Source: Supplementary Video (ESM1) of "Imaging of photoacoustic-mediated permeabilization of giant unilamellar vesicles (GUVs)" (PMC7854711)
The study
The authors fire nanosecond laser pulses at light-absorbing films to launch short, mostly compressive pressure pulses, and test what these do to GUVs, cell-free lipid-bilayer vesicles used as models of cell membranes.

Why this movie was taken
The caption does not describe it; from its appearance it is most likely the real-time fluorescence imaging of GUVs during acoustic pumping. The GUVs (POPC with 1 mol% rhodamine-labelled lipid) are filled with sucrose and FITC-dextran (4 kDa, green); the red membrane label is not seen here. They sit in glucose solution in a quartz cuvette, on a gelatin gel meant to hold them in focus. A carbon nanotube-PDMS film, at least 7 mm away, is pulsed at 10 Hz (100 mJ/cm², about 1 MPa at the GUVs). Single panel. Images were collected at 2 Hz; the movie's time step, total duration and pump start are not stated. No clock or scale bar. The dark marks are not identified.

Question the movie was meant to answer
Does the green fluorescence, size, shape or position of the GUVs change during exposure to the pulses, and with what time course?

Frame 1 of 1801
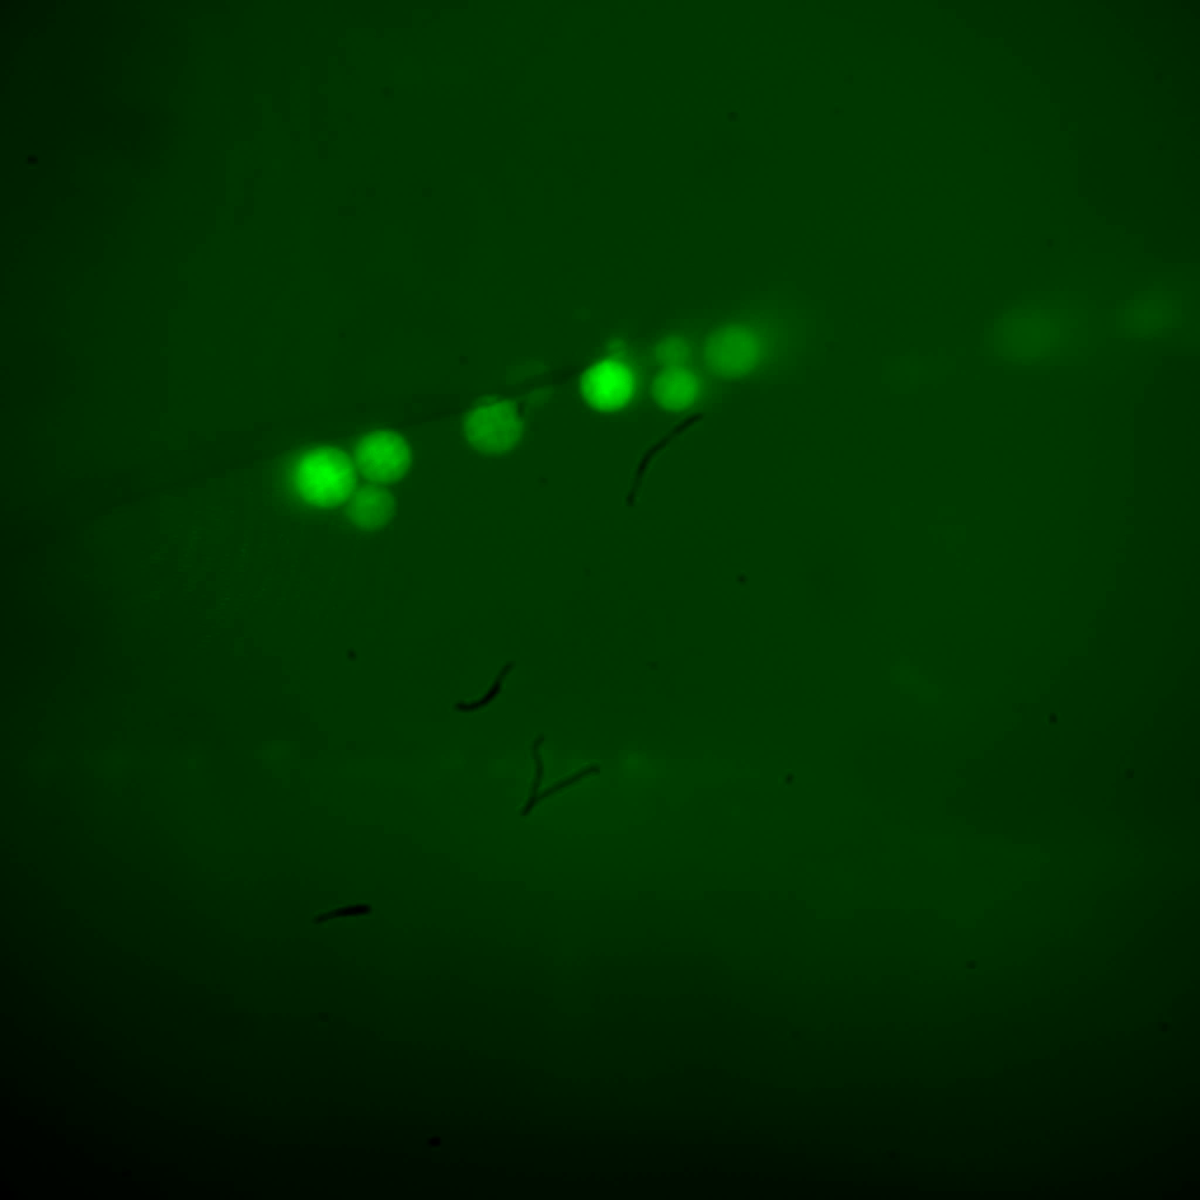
Each vesicle here is a cell-free compartment: one POPC bilayer, or a few, enclosing sucrose and 4 kDa FITC-dextran, with glucose outside. With no cytoskeleton, pumps or repair machinery, the membrane holds its cargo only because sugars and dextran cross an intact bilayer very slowly. Sucrose makes the vesicles denser than the medium, so they sink and rest on the gelatin. The experiment asks whether repeated pressure pulses of about 1 MPa breach that barrier. Pores should let dextran escape and dim the lumen, perhaps with little change in size; rupture should abolish a vesicle abruptly, while streaming or a shifting gel would move it intact.

At this point the vesicles are sealed enough to retain dye: their lumens fill as smooth discs well above the surrounding medium. Their round outlines, even in the touching group of three, suggest closed membranes with no obvious deformation. They lie in a row along a faint dark line, probably an edge or crease in the gel, and the blurred ones at the far end sit out of focus. Brightness differs between similar-sized neighbours, which probably reflects uneven loading, focal height or earlier leakage. One frame cannot separate these, nor show whether pulsing has begun, so each vesicle must serve as its own baseline.

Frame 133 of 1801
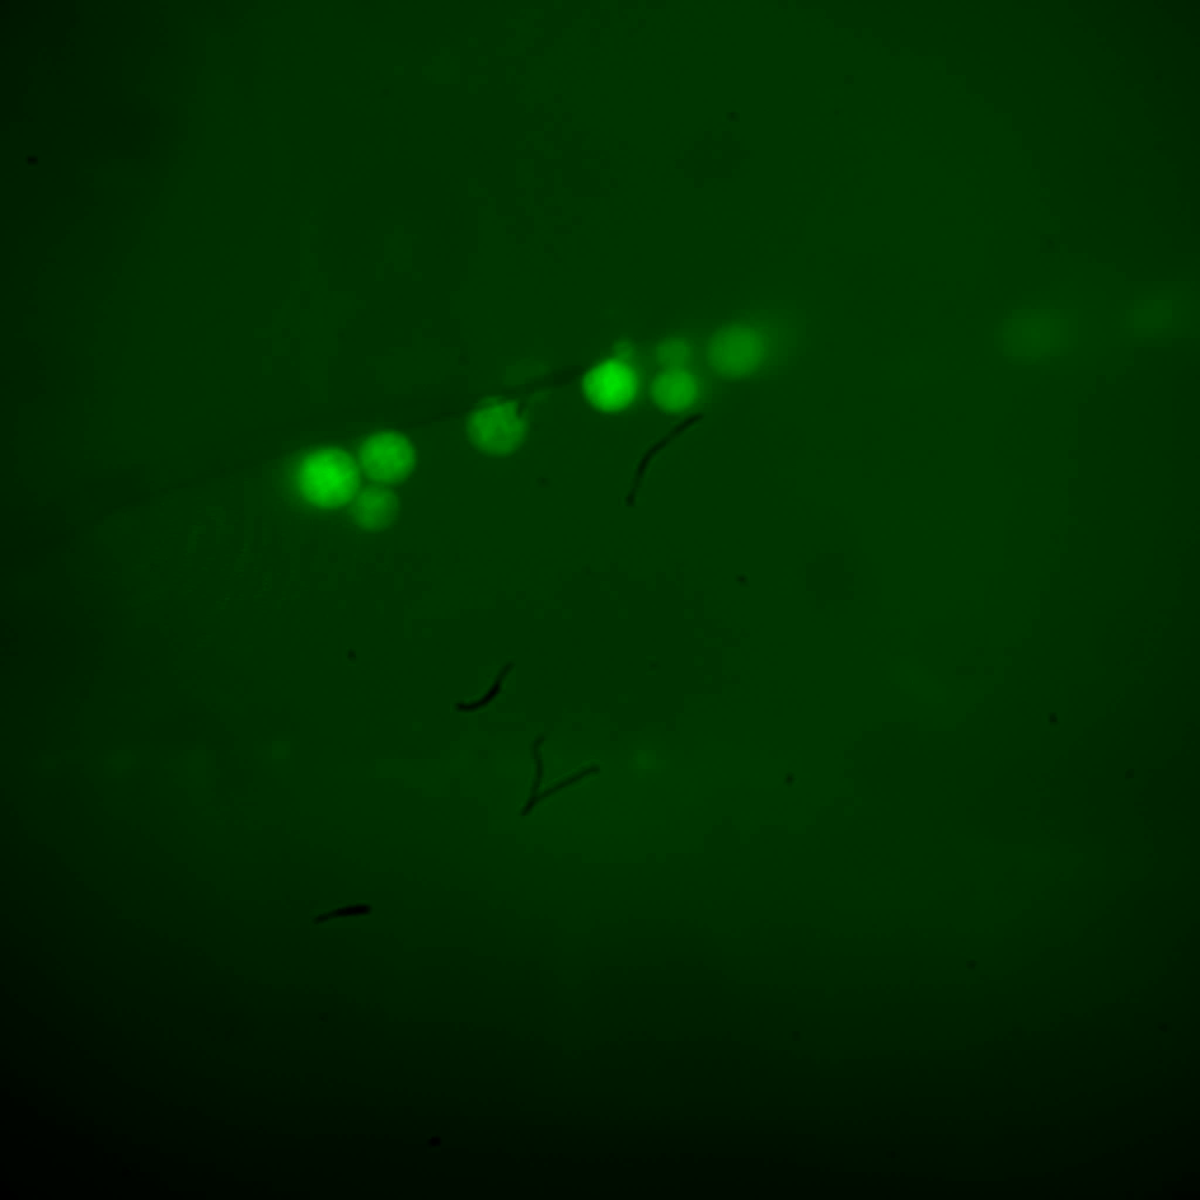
The vesicles are still holding their dextran: all the main ones persist as round, filled compartments of about the same size, and none ruptures. Their lumens dim gradually, by roughly 10-15% above background, with no single vesicle dropping sharply. The medium darkens too, by about 6%, and no brighter cloud forms beside any vesicle. That shared, slow loss fits FITC bleaching under continuous illumination better than pores opening. A small leak is not excluded, because escaped dextran would quickly dilute into the glucose.

Most vesicles have crept a small fraction of a diameter along the row, and the touching trio moves as a unit. The faint, probably out-of-focus vesicles resting in the lower field shift the same way, while only the small vesicle next to the bright one shifts slightly against them. So the gel or the whole sample has probably moved a little. The dark marks stay put, but if they lie on the optics they cannot exclude this. The notch in the lone middle vesicle also stays fixed as the vesicle shifts, so it is probably an overlying mark rather than a membrane dent.

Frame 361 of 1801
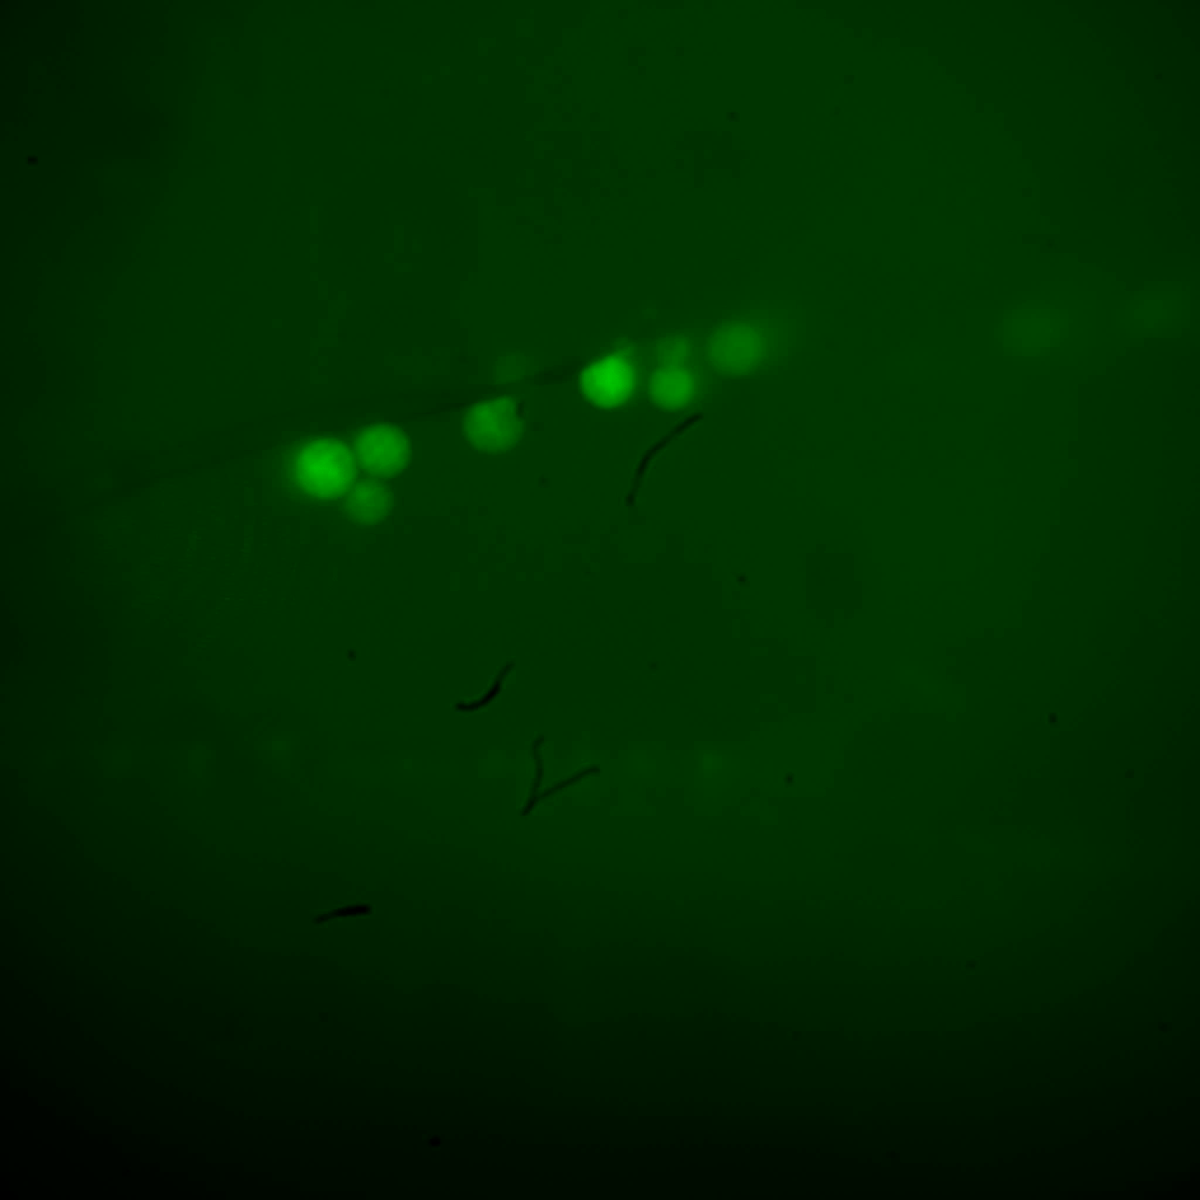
The vesicles remain closed compartments that are steadily losing signal. All keep their round outlines and approximate size, while most dextran-filled lumens lose a further 15-20%, together and without a sudden step. The medium falls by only about 5%. Bleaching can explain the difference, because trapped FITC-dextran cannot be replaced, whereas free dye outside can exchange with unbleached dye. Slow leakage through small pores would look much the same, since this loss could come from either.

The vesicles hold nearly still at first, then creep later in the interval. The touching trio travels farthest, about a sixth of a diameter and mostly across the row, and stays together; the others move less. The crease beside them shifts across the row too, so the gel probably carries its resting vesicles. Meanwhile, a faint, probably out-of-focus vesicle in the lower field drifts the opposite way along the row by about one vesicle diameter, speeding up late, while others near it barely move. One body travelling so much farther than its neighbours argues for local flow, perhaps convection or acoustic streaming, on top of the gel's movement.

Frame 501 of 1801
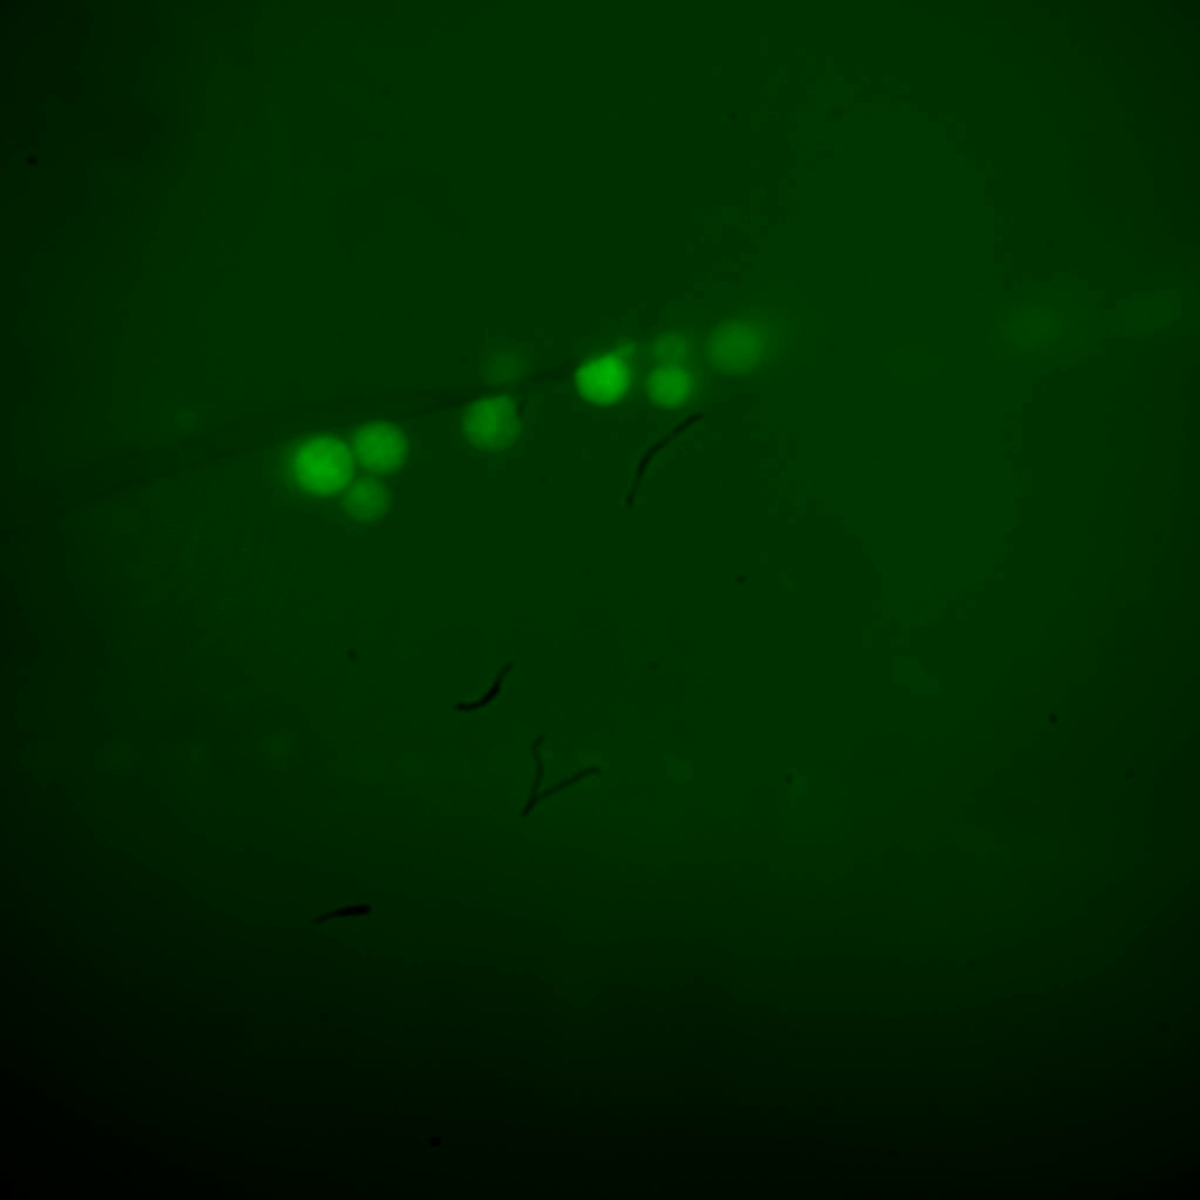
The vesicles still keep their barrier well enough to hold a dextran-filled lumen, and none bursts, swells or collapses. The main ones dim a little more, gradually and together, with no step in any single vesicle. That again fits FITC bleaching, though slow leakage would look similar without a bleaching control or the membrane label.

The creep along the row is now small and uneven. The touching trio moves only a few hundredths of a diameter and stays together. The bright vesicle beyond the lone one shifts about a tenth of a diameter toward the trio, slightly more than its neighbours, so the row is not moving as one rigid piece. Much fainter bodies in the lower field, probably out-of-focus vesicles, keep drifting the opposite way, the clearest by roughly one and a half diameters if tracked correctly. This supports local flow, with vesicles in the row probably held back by the gel or its crease. Convection and acoustic streaming remain indistinguishable without a known pump start.

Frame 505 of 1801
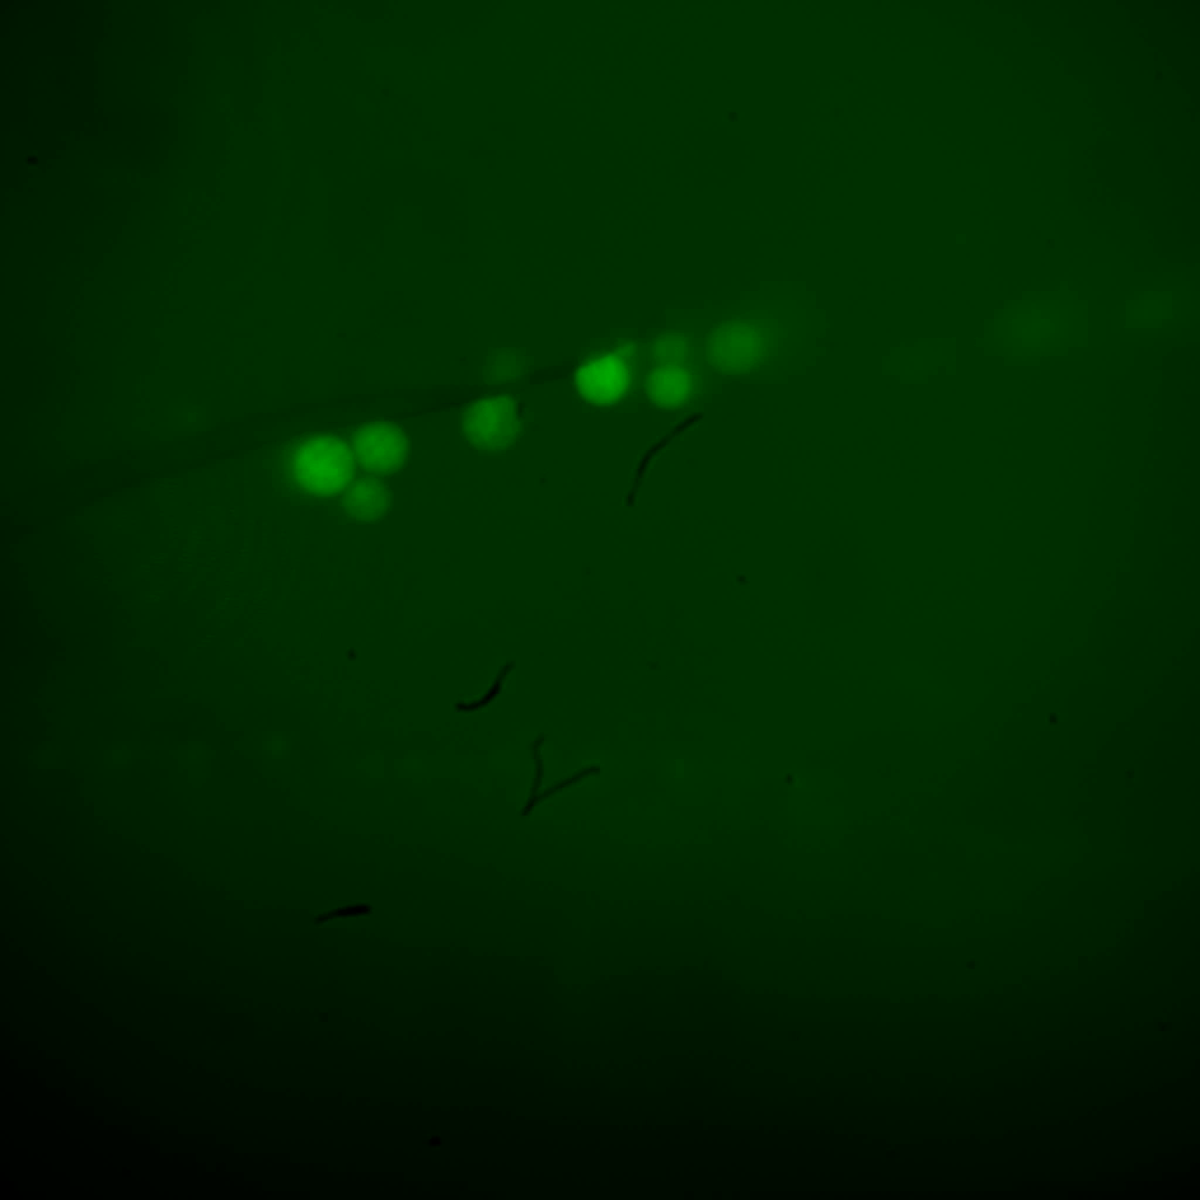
The vesicles do not visibly respond in this short interval. The touching trio, the lone vesicle and the group beyond it keep their positions, sizes and dextran-filled lumens, so no membrane has ruptured and no pore has opened widely enough to empty a compartment.

A faint halo does appear around the blurred vesicle at the far end of the row, and dim bodies farther along become clearer. This is probably not escaping dextran: the vesicle itself does not dim, and the halo appears abruptly together with a change in background across much of the field, as expected from a video-compression refresh. The dim bodies are probably out-of-focus vesicles that were already there.

The faint bodies in the lower field become harder to see at the same moment, but both the drifting and the resting ones are still present in the same places. They are therefore probably real vesicles, and the drift and local flow read from them stand, although small changes in the medium's brightness should be treated with care.

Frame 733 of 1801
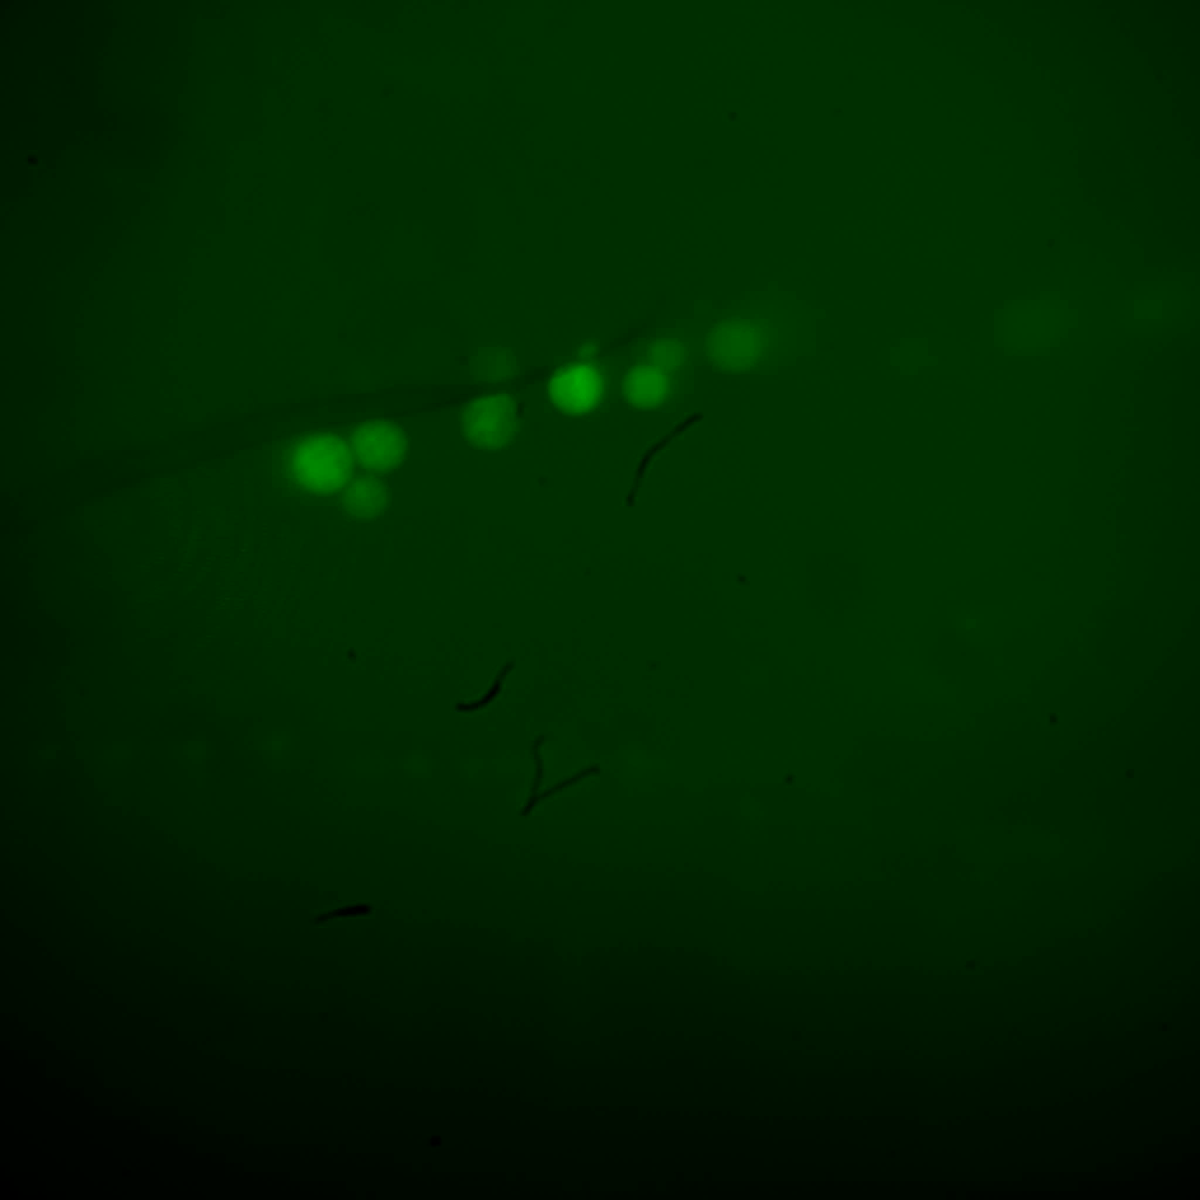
Two vesicles now move independently of the rest of the row, while their membranes still hold dextran. The bright vesicle beyond the lone one travels about half a diameter toward it, starting slowly, then advancing fairly steadily and sliding clear of the crease that cut across its upper edge. Its smaller in-focus neighbour stays almost still at first, then follows by a similar distance. The trio, the lone vesicle and the blurred far vesicle barely move, so stage drift cannot explain this. Weak flow, perhaps streaming or convection, or local gel creep probably carries vesicles that adhere loosely to the gel. A tiny satellite, probably a small attached vesicle, travels with the bright one but shifts from its side toward its top, as by rolling or on a flexible tether.

Faint vesicles off the row move faster, which supports flow. One across the crease passes the trio, covering about three diameters the opposite way. The lower-field drifter covers nearly five and turns toward the row. It briefly flares about threefold beside a fixed faint streak, then continues as a compact spot, so the flare is probably optical rather than rupture.

The in-focus vesicles keep their shapes and show no sudden loss, though most lumens lose a further 12-20%. Bleaching still fits, with slow leakage not excluded.

